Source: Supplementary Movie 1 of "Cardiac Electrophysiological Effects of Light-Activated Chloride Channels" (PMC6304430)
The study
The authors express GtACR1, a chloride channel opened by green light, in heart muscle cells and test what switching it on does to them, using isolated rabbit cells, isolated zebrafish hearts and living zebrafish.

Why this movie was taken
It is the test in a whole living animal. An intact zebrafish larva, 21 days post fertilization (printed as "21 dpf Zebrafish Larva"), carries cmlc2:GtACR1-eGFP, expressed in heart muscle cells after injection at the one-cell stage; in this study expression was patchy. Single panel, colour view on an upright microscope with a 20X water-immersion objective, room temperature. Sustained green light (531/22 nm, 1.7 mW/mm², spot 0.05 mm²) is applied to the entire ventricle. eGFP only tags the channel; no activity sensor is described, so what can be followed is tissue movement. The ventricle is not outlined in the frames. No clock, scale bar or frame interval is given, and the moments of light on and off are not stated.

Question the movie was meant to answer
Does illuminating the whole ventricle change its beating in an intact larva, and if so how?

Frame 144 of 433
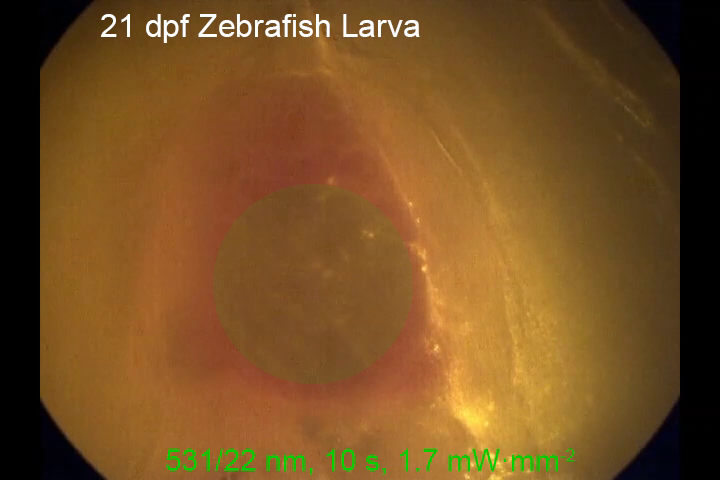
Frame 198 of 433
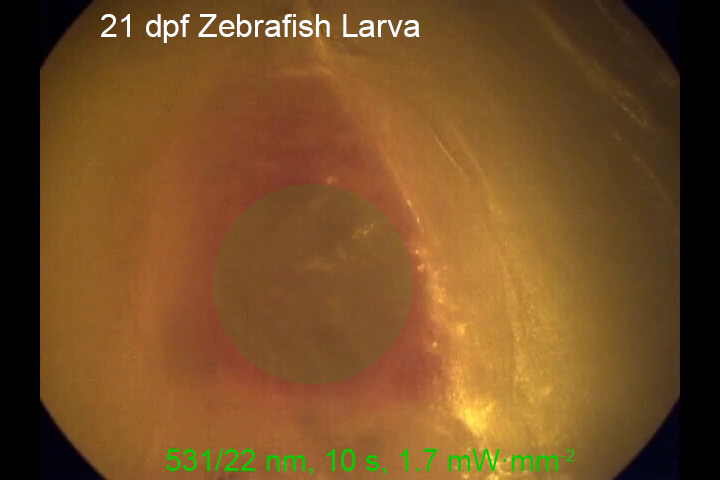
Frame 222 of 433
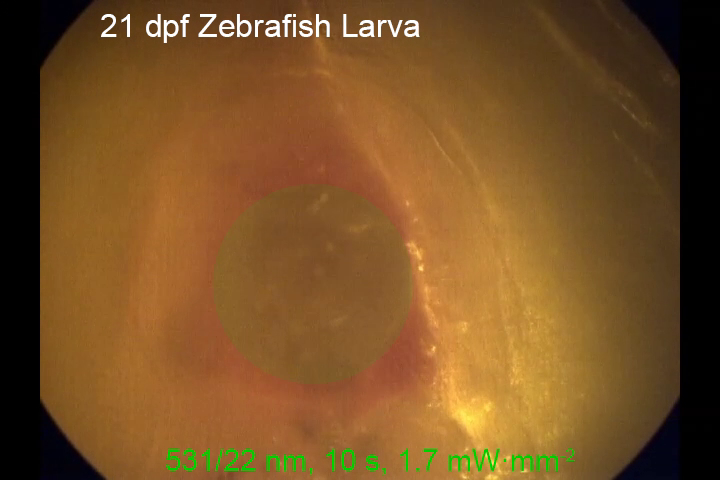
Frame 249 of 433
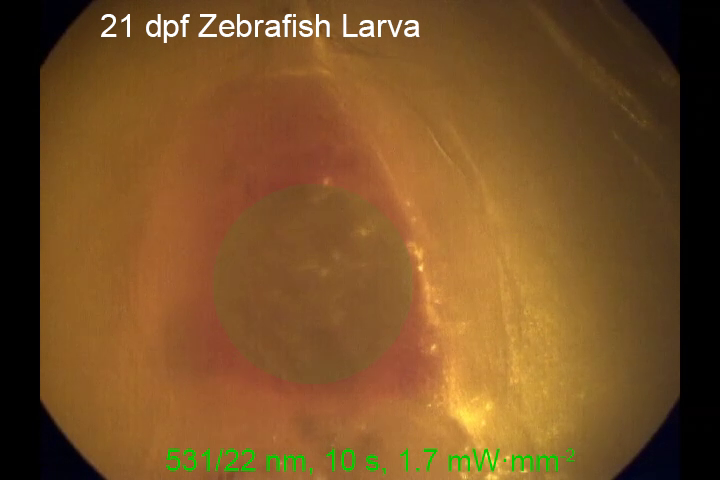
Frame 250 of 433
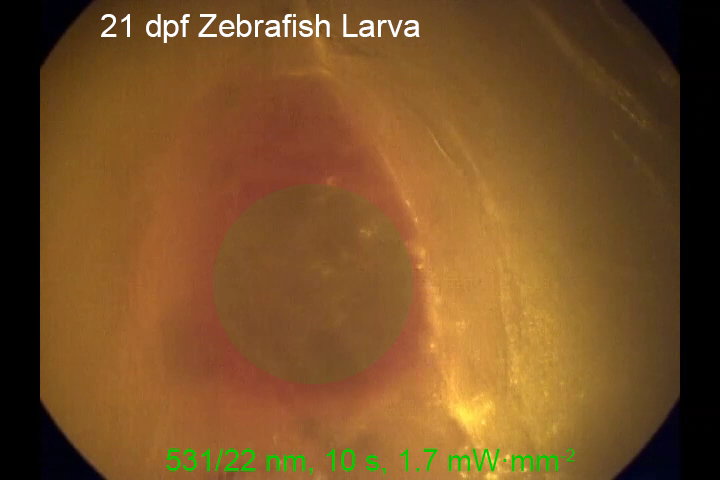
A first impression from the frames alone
Ventricle stands still while the atrium beats, then follows only alternate full atrial contractions. Seen: during the light annotation the atrial corner empties fully near 137, 174, 212, 250, 287, 324 and 362. Ejection follows only 212, 287 and 362; after 137, 174, 250 and 324 the tip stays full. Before and after the annotation, ejection follows every atrial emptying. This is a mechanical 2:1 atrioventricular pattern, which is more than a simple stop or slowing. Parity also matters: one alternating pattern run backwards would make 137 a conducted beat, so only that first beat needs stronger suppression than the later steady state. Established: prolonged depolarization keeps sodium channels inactivated. Inference: excitability at the canal or in the ventricle recovers in more than one slow atrial interval (about 37 frames) but less than two.

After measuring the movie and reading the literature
Lit ventricle ejects after alternate atrial emptyings
In one zebrafish larva, during 10 seconds of green light on the ventricle, blood was ejected after only 3 of 7 full atrial emptyings, in strict alternation once it restarted, so the ventricle was slowed and partly uncoupled from the atrium and did not stay stopped.

What cannot be tested comes first. This is one larva, one light exposure and no electrical signal; no non-expressing larva or other movie is available. Cause, site and mechanism are inferred.

The paper says light inhibits ventricular contraction in such larvae. In this movie the inhibition is partial and patterned. In 7 of 7 strong events under light the lower-right corner pales while the body reddens, as expected of an atrium emptying into a ventricle. Ejection follows 3 of 7, at 212, 287 and 362, and is missing after 137, 174, 249 and 324. Tip falls are 0.118-0.134 against 0.011-0.030, and the left wall agrees. After light-off 3 of 3 emptyings are followed by ejection. Drift, looping and overlay do not account for this.

Several measurements narrow the first reader's account. The atrium does not empty fully between 78 and 137 and then does so every 37-38 frames, against about 13.6 before, so it is affected too. Conduction was imperfect before light: the event near 50 had no ejection. Small atrial peaks follow full emptyings by 14-15 frames in 7 of 7 cycles and by 26-27 in 4 of 7; those at 264 and 338 produced no ejection. The 2:1 rule therefore applies to full emptyings only. The small peaks are strongest in the atrial corner. They suggest an upstream pulse near the unlit rate, but the evidence is mixed: one test favoured a 12.5-frame clock, one failed, a thirds test gave 6 of 14 slots with p 0.05-0.08, and forward prediction was poor. I do not claim the clock or two-level block.

The likeliest cause is failed excitation at the canal or in the ventricle. Figure 6 shows local loss of action potentials in depolarized tissue; against this, Figure 5 shows beating preserved with shortened action potentials, and the atrium-to-tip delay was not lengthened. Ventricular activation too weak to eject remains possible. The proposed fixed recovery window fails: beat 174 did not eject 96 frames after the last ejecting beat, yet later beats did after 75. Suppression was stronger early; a declining photocurrent could explain it, untested.

Ventricle-only failure under light is already known in zebrafish embryos with a different opsin. What remains new is a counted alternation, 3 of 7, under ventricular GtACR1 in one 21-dpf larva, not described in the source passages or figures examined. The decisive test is ECG or voltage imaging with separate light spots and non-expressing siblings.

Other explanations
1. Two-level block under an unchanged upstream pulse (every third pulse empties the atrium, every second of those is ejected). For: small peaks 14-15 frames after a full beat in 7 of 7 cycles, near the pre-light interval of about 13.6; they are strongest in the atrial corner (the top 8 of 234 tiles are all there). Against: peaks at exact thirds in only 6 of 14 slots, p 0.05-0.08; an earlier phase test failed (p 0.68-0.85); the second peak is missing in 3 of 7 cycles; the only favourable test (p 0.002-0.003) was designed after seeing the traces. 0.3.
2. Atrial bigeminy or early weak atrial beats coupled at 14-15 frames. For: coupling in 7 of 7. Against: leaves the +26 peaks (4 of 7) and those at 100-124. 0.3.
3. Passive blood shifts: 227, 301, 376 coincide with ventricular refill after ejection; not so for 151, 188, 264, 338. Partial contributor.
4. Ventricle activated but too weak to eject (mechanical alternans): against, no fall at tip or left wall after failed beats, full strength on the next; cannot be excluded without voltage. 0.15.
5. Atrial slowing by stretch or back-pressure, reflex, or stray light on the atrium (disc edge lies close to the corner): inseparable here.
6. Independent ventricular escape at half the atrial rate: against, delay 6-7 frames in 3 of 3. 0.04.
7. Spontaneous block from mounting or anaesthesia: the drop at 50 shows a predisposition; as sole cause 0.08.
8. Overlay, drift, looping or compression artefact: against, checks, and control masks (0-8 detections against 31). Under 0.02.

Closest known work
Nearest opened: PMC8733579 (keyword passages), review summarising Arrenberg 2010: NpHR light in 1-5 dpf zebrafish stops both chambers or only the ventricle depending on the area lit. Same: light-induced ventricular failure with the atrium beating. Differs: hyperpolarizing pump, embryos. Left as new: a counted 2:1 alternation (3 of 7) under ventricular GtACR1 in a 21-dpf larva, with atrial slowing. Arrenberg 2010 itself was not opened and may show AV ratios.
PMC6304430 (source, opened): same movie, reports inhibition; alternation not found in passages read.
PMC10435232 (opened, keyword passages): GtACR1 and cation channelrhodopsins arrest 4-dpf larval hearts after 100 ms whole-heart light; no AV ratio in passages read.
Search openings only: PMC8558220 and PMC10969970 (zebrafish AV canal, genetic AV block), PMC4722014 (human multilevel block), PMC5024162 (GtACR in rat cells).

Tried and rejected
Regular upstream clock, four tests:
curvature detector, R 0.10-0.17, p 0.68-0.85, confounded by rebound 6 frames after full falls;
true-maximum detector with free period, 12.5 frames, p 0.002-0.003, designed after seeing the traces, and counting two ejection-linked peaks (217, 368);
exact thirds within each cycle, 6 of 14 slots against 3.2-3.4 expected, p 0.05-0.08;
forward prediction from the period in frames 100-136 (11.8), residuals up to 5 frames, not predictive.
The clock is therefore not claimed.
Short-window periodograms were ambiguous, with peaks in control regions.
Rejected: drift and looped frames, prolonged AV delay, 'ejection follows every atrial emptying' before light without qualification (event at 50), a single fixed recovery time.
Small peaks may be sinus venosus pulses, partial atrial contraction or inflow; colour cannot decide.

